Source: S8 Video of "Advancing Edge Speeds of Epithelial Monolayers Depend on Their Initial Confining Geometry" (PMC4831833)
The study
The authors grow epithelial cells to confluence inside circle, square or cross-shaped openings in a PDMS stencil on collagen-coated plastic, peel the stencil off, and film how the cell sheet behaves. They use MCF7 (human breast cancer) and MDCK (control epithelial) cells and ask whether a cell's position within the starting shape affects its motility.

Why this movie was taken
It is part of the cytoskeletal inhibitor experiments. It shows MCF7 cells from a cross-shaped stencil, treated with blebbistatin (50 µM), which inhibits myosin 2. The field shows one arm of the cross; its narrow tip, called the vertex, points down and its straight edges are called the sides. Single panel, phase contrast, 10X objective, with no fluorescent marker. The printed clock runs from 00:00 to 48:00 hrs; images were acquired every 10 minutes, but the movie has only about 37 distinct frames and their interval is not stated. Scale bar 200 µm. The treatment is known from the caption, not from a label in the frames.

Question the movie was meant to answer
How do the cells and the border of the sheet behave over time after release from the stencil when myosin 2 is inhibited?

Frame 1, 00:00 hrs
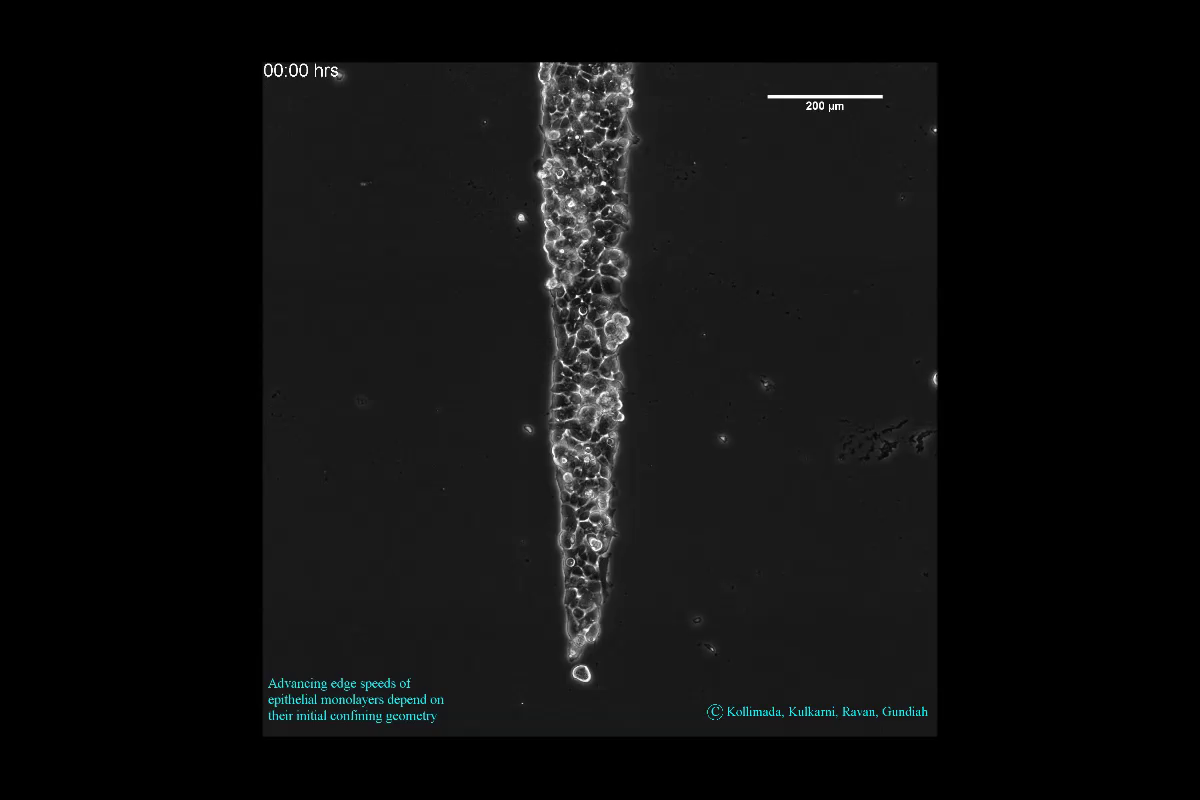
MCF7 cells are epithelial breast cancer cells that hold together through E-cadherin junctions coupled to cortical actin, and grip collagen through integrins. In a sheet given free space, border cells normally push out lamellipodia by Arp2/3-driven actin assembly, while myosin 2 contracts the actin network, retracts cell rears, tensions the junctions and, in many epithelia, pulls on actin cables along the free edge. Blebbistatin blocks myosin 2's ATPase cycle without directly stopping actin polymerisation, so the experiment asks how well protrusion spreads the sheet when contractility is reduced, and whether the narrow vertex and long sides then behave differently.

At time zero the sheet still carries the stencil's imprint: the arm tapers from roughly 150 µm wide to a vertex only a few cells across, with nearly straight sides and bare substrate beyond. The cells are small and tightly packed, with phase-bright boundaries, and rounded cells sit in clusters on or within the layer, probably piled up by crowding, though some may be dividing or dying. Few border cells have spread outward, beyond small thin projections along the sides. One rounded cell lies just past the vertex, apparently separate. This still frame cannot yet show any effect of the drug.

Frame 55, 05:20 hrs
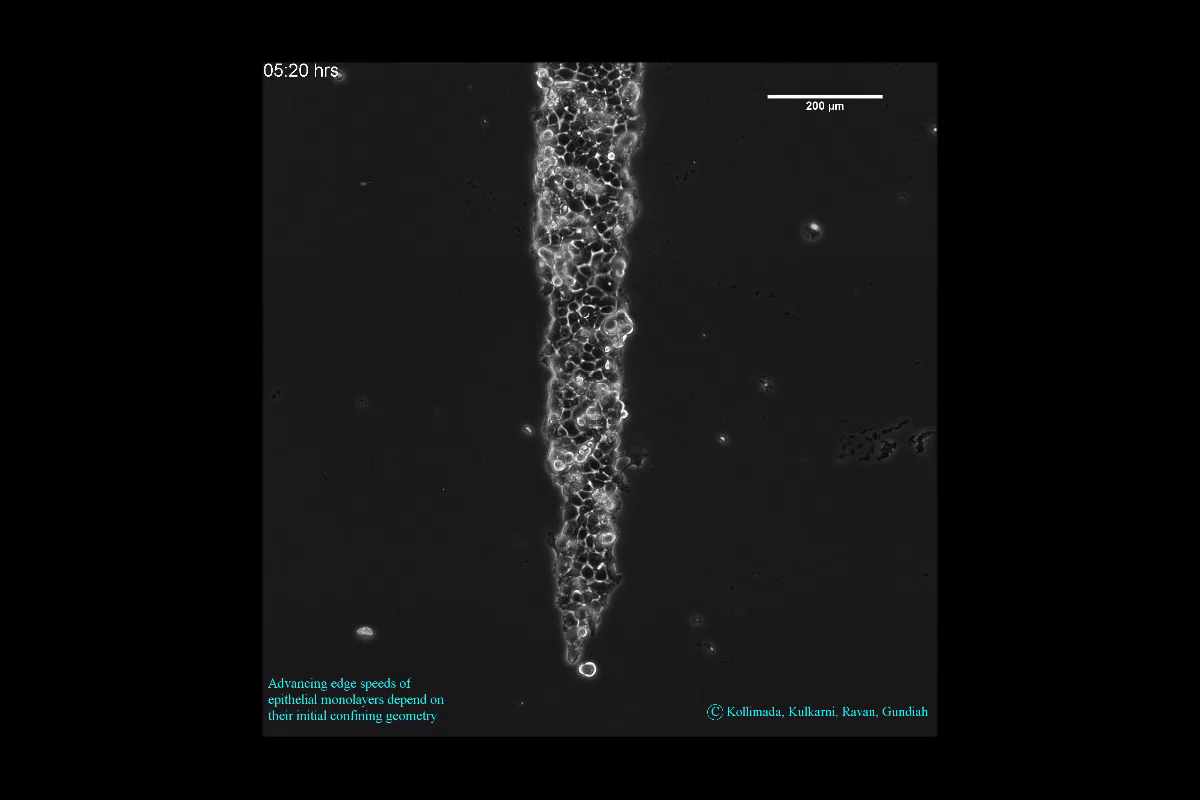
The border cells are now spreading onto bare collagen, but slowly and unevenly, and mostly along the sides. The base of the arm has widened by roughly 20–25 µm, about 2 µm per hour per side, with most of the gain after 02:40, while the vertex has barely advanced. Thin, ruffled margins and small pointed projections break up the stencil's straight edges, and a cell on one side reaches outward about halfway down the arm. Actin-driven protrusion evidently continues under blebbistatin; weakened edge tension could explain the raggedness, but without an untreated sheet here that is a guess.

Inside the sheet, cells show clearer polygonal outlines and stay in contact, so junctions are holding. The widening probably comes from crowded cells relaxing and flattening outward as well as from crawling, though focus may sharpen the outlines. Rounded clusters persist, and the lone cell beyond the vertex remains round, so it has not spread on the collagen.

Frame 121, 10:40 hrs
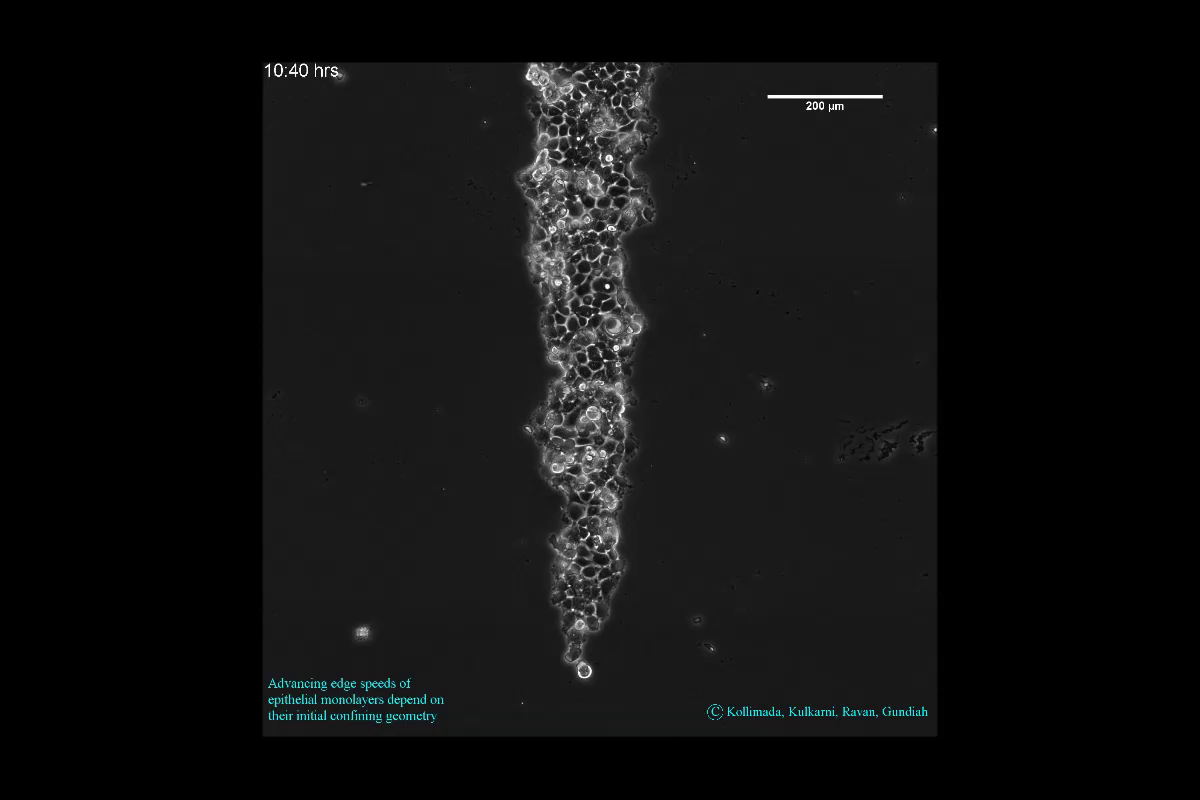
The sides are now advancing as separate bulges rather than as one even front. Groups of border cells near the base and about halfway down the arm have spread outward, widening the sheet there by roughly 20–40 µm, or about 2–4 µm per hour per side, while neighbouring stretches have hardly moved. The bulges have thin, ruffled margins, consistent with lamellipodia gripping the collagen. In other epithelia, actomyosin tension along the border evens out such differences, so weakened myosin 2 probably lets local protrusion persist, though uneven crowding could also contribute.

Cells behind the bulges remain in contact, so the front moves as a joined sheet. The cell that reached out alone at 05:20 has drawn back somewhat as the border around it filled in, and some piled-up cells at the margin have flattened into the layer, feeding the spread.

The vertex has not advanced; its few cells form a narrow neck, and the round cell beside it has shifted to touch the tip without spreading.

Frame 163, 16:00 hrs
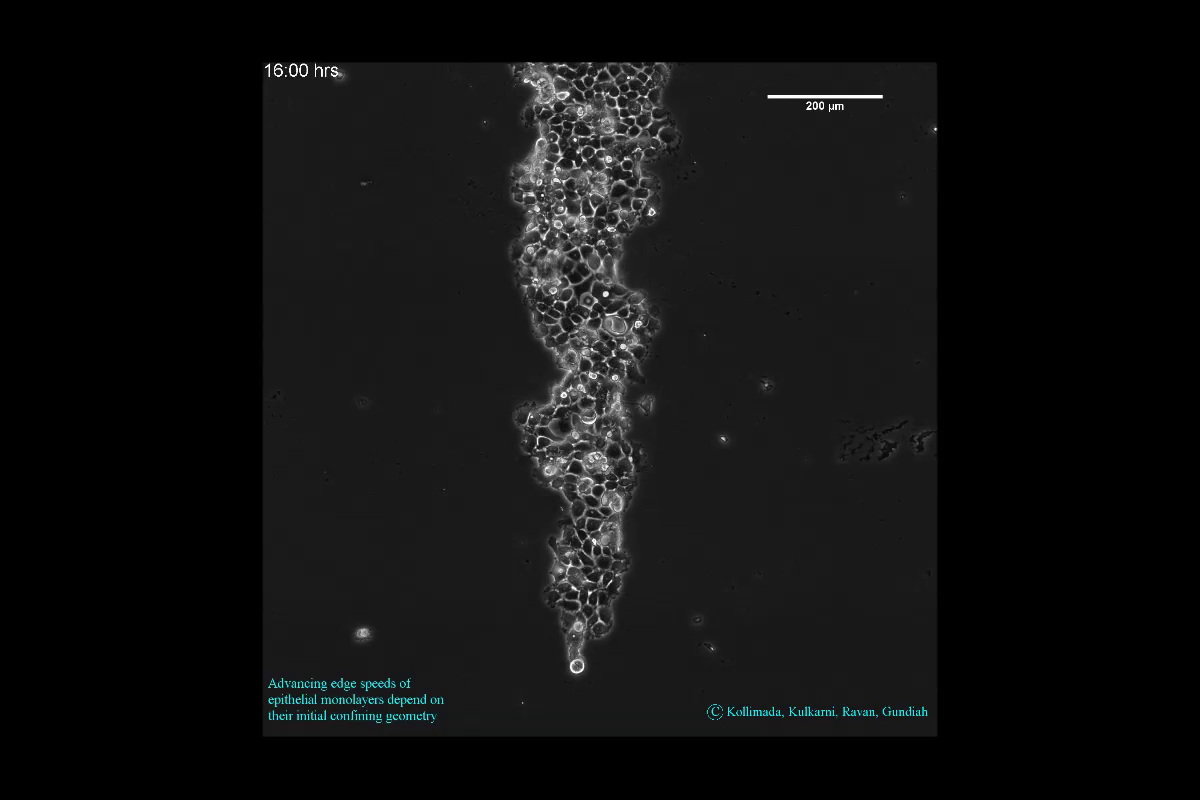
The border cells keep spreading at about the same slow pace, and the unevenness between them is growing. The base of the arm has widened by another 30 µm or so, roughly 3 µm per hour per side, and cells have enlarged the bulges partway down. The border between bulges has barely moved, leaving deep notches. Cells in the bulges keep thin, ruffled margins while neighbours stay joined, so both protrusion and junctions hold. Weak edge tension is still the likely reason the notches are not pulled straight, though here that remains unproven.

One border cell has reached out on a stretched process and by 16:00 sits just outside the sheet, fan-shaped, apparently held by a thin tether. Slow rear retraction, as seen in other cells with myosin 2 blocked, could explain the tether.

The vertex still lags. Its neck has thinned to a strand, and the round cell has shifted slightly toward the sheet without spreading, so too few spread cells may be there to lead an advance.

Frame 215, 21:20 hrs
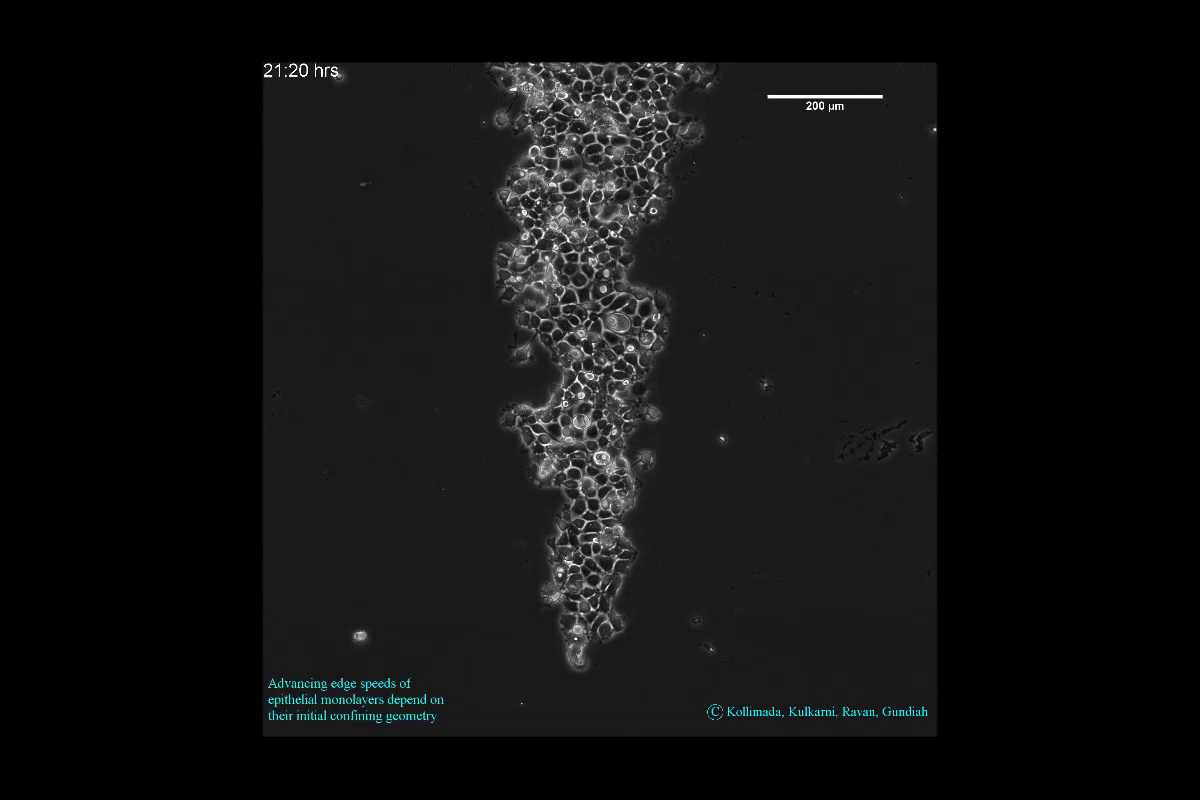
Border cells at the base of the arm now spread faster, and some are pulling partly free of the sheet. At the outermost base the sheet has widened by roughly 100 µm, counting protruding cells, but only about 40 µm a little further down, so the gain is local. Next to the base and about halfway down one side, cells stand beyond the border on long, thin processes. This fits protrusion outpacing myosin-driven rear retraction, though loosened contacts could also contribute. The fan-shaped cell seen at 16:00 is back against the border, so this separation can be reversible.

Most cells still tile together, and junctions evidently hold. One notch has partly filled, while the one on the opposite side has deepened between growing bulges.

At the vertex, the round cell lost its bright rim by 18:40, and a flatter, broader tip took its place. It has probably finally spread on the collagen, although detachment cannot be excluded. The tip itself has not advanced.

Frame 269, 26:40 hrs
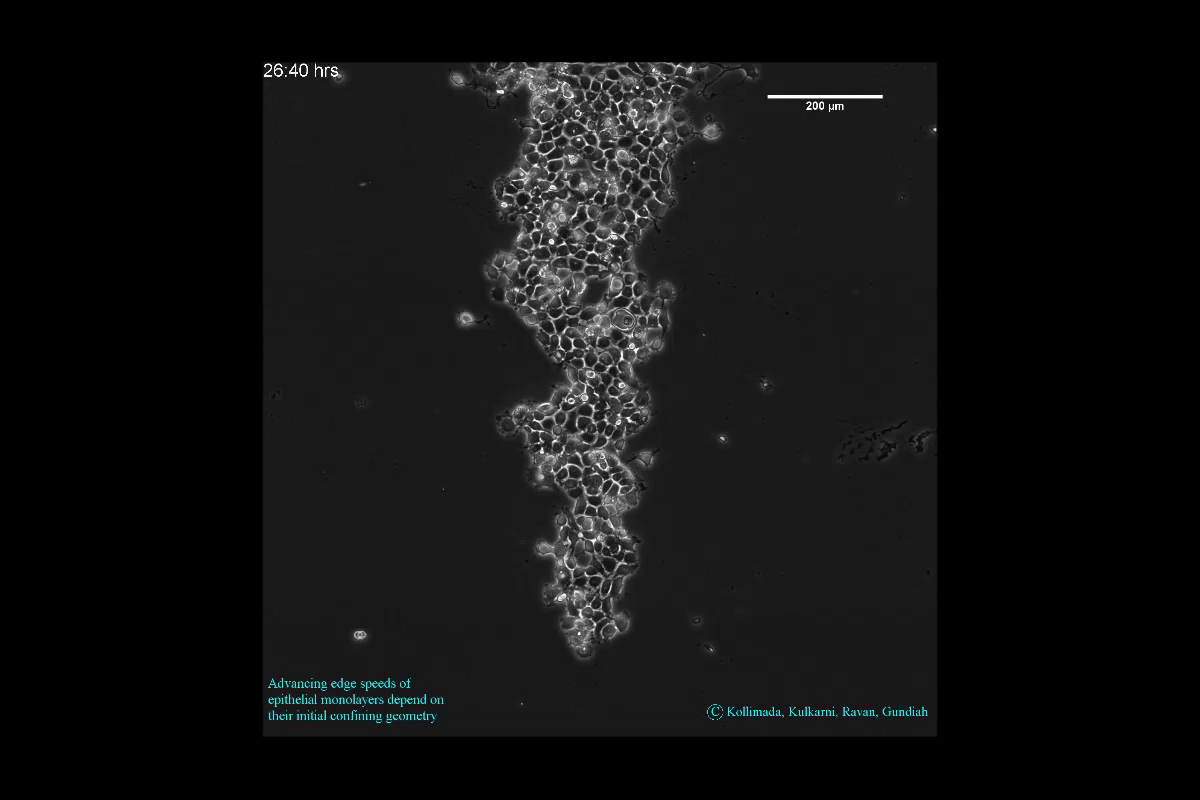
One cell now escapes while the joined front largely stalls: the sheet's area grows by only about 3%, after nearly 20% over the previous interval. The cell on long processes about halfway down one side has broken free. If it is the same cell throughout, it moved about 50 µm by 24:00 and a further 100 µm by 26:40, turning toward the base. Dark, branched processes trail from its compact body, consistent with slow rear retraction under myosin inhibition. Once free it covers 20–40 µm per hour, far faster than the sheet, so its neighbours may have been restraining it, though what broke its contacts is unclear.

Cells at the base also reach out on long, partly looped processes, and at one corner neighbours fill in behind a leading cell, beginning a file that has gained roughly 65 µm. Another cell stands off one side on a thin tether. The main border has gained little net width, and its notches remain. Most cells still tile together, but by 26:40 a dark, gap-like area appears near the middle bulges. It could be a local junction failure or one very flat cell.

The vertex has drawn back roughly 20 µm and become blunter. Its narrow tip was probably absorbed into the cells behind, showing that some shortening still occurs despite the drug.

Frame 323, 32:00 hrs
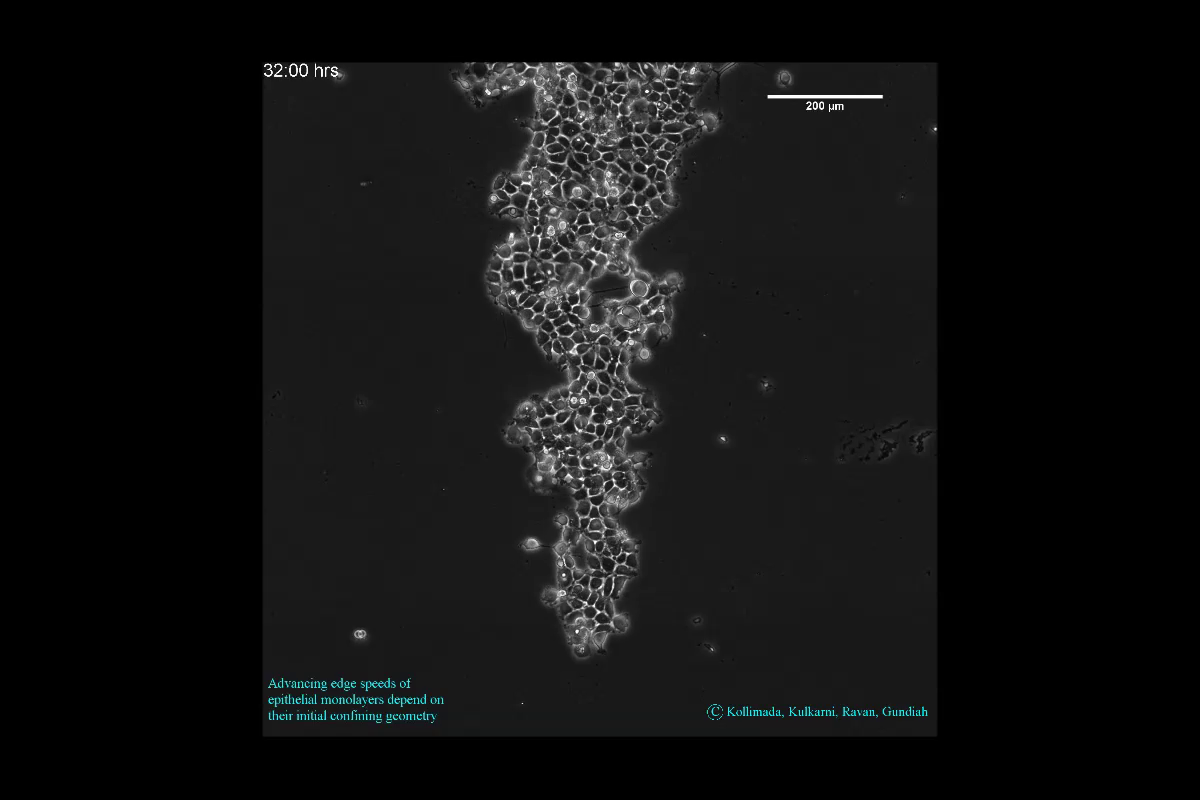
A hole has opened inside the sheet: the dark area between the middle bulges became a clear gap by 29:20 and by 32:00 is roughly 75 µm long. It is now almost as dim as the bare substrate outside, which argues against one very flat cell. Cells on its outer side have shifted outward by some 40 µm, so they may have pulled away from their neighbours, and the thin dark strands that still span the gap are probably stretched processes or retraction fibres. In MDCK cell islands the same dose of blebbistatin ruptures many cell contacts (PMC13370384), so weakened junctions are a plausible cause, but loss of a cell could also have opened it and nothing here reports adhesion.

Elsewhere, separation reverses. What is probably the escaped cell reached the neighbouring bulge by 29:20, tethered to it, and is no longer isolated by 32:00; a long fibre remains along its likely path. The border also fills in around formerly protruding cells at the base, while a cell nearer the vertex pulls out on a thin tether.

These exchanges add little net width, and the vertex remains stalled.

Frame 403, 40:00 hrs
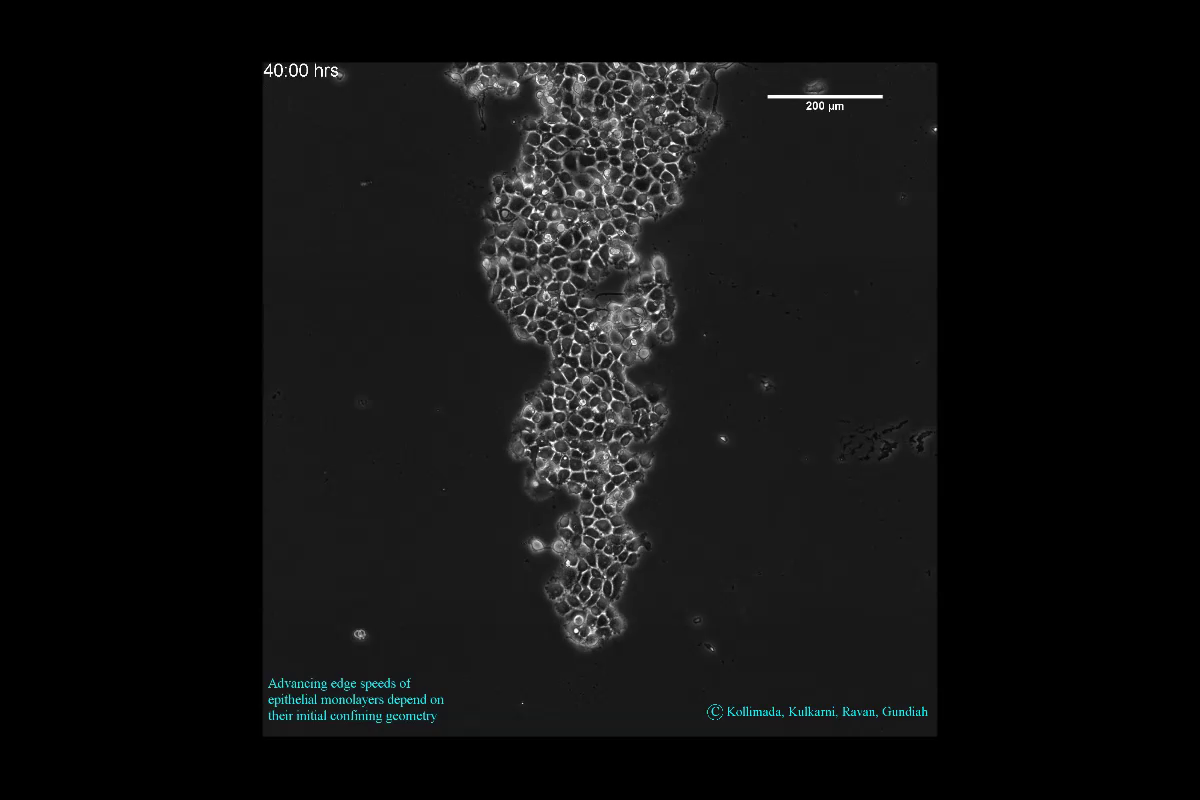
The border cells are now smoothing the sheet's outline more than enlarging it. Along one side, cells had filled the notch between the two upper bulges by 37:20, making a single front, while the base gained only about 20 µm in width. Piled-up cells in the lower bulges also settle into the flat layer. Protrusion and cell rearrangement can evidently close a shallow notch under blebbistatin, so reduced contractility does not preserve every irregularity.

The internal gap behaves differently. Its outer wall beside the opposite notch has thinned to a narrow, dim strip by 40:00, probably very flat cell margin; a break through it cannot be excluded, but no clear opening shows. A swollen, bright-rimmed round cell formed part of that wall through 37:20 and is gone by 40:00. Flatter cell material now borders the gap in its place, so it may have spread, although bursting or detachment remain possible. Cells have narrowed the gap somewhat, probably by crawling inward, but dark strands still cross it.

At the base, cells trail long, branched processes, and the rounded cell near the vertex stays tethered, consistent with impaired rear retraction. The vertex has receded another 10–15 µm and remains blunt.

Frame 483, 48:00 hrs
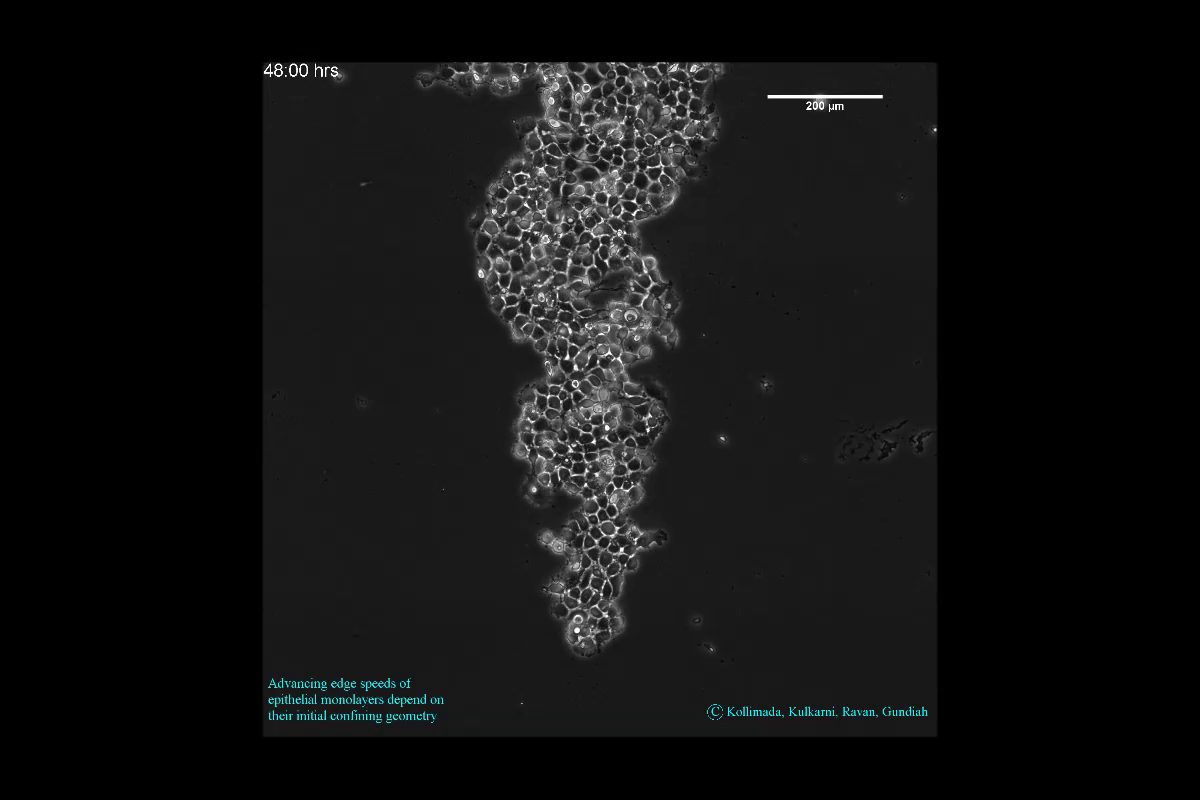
The sheet is now mending and rounding its border more than spreading. Cells have moved into the thin strip between the internal gap and the notch, which by 45:20 is a solid wall again, and by 48:00 they have narrowed the gap, though dark strands still cross it. In MDCK gaps treated with blebbistatin, crawling becomes the dominant way of closing (PMC4510701), so this fits protrusion and re-adhesion, without excluding residual myosin activity.

The tethered cell near the vertex stayed apart through 45:20 and is back against the border by 48:00, while a cell on the opposite side reaches outward. The long processes at the base have largely disappeared, so rear retraction appears slow rather than abolished. At one corner of the base a joined file of cells, partly out of view, has advanced about 50 µm, the clearest local gain.

Net advance is otherwise small: the largest bulge gained 5–15 µm, the arm's width near the base hardly changed, and the vertex regained about 10 µm, less than it had lost. Over 48 hours the sides spread slowly and unevenly while the vertex failed to advance. In an untreated MCF7 arm from the same study the sides also widen while the vertex moves little, so that contrast does not require myosin inhibition.

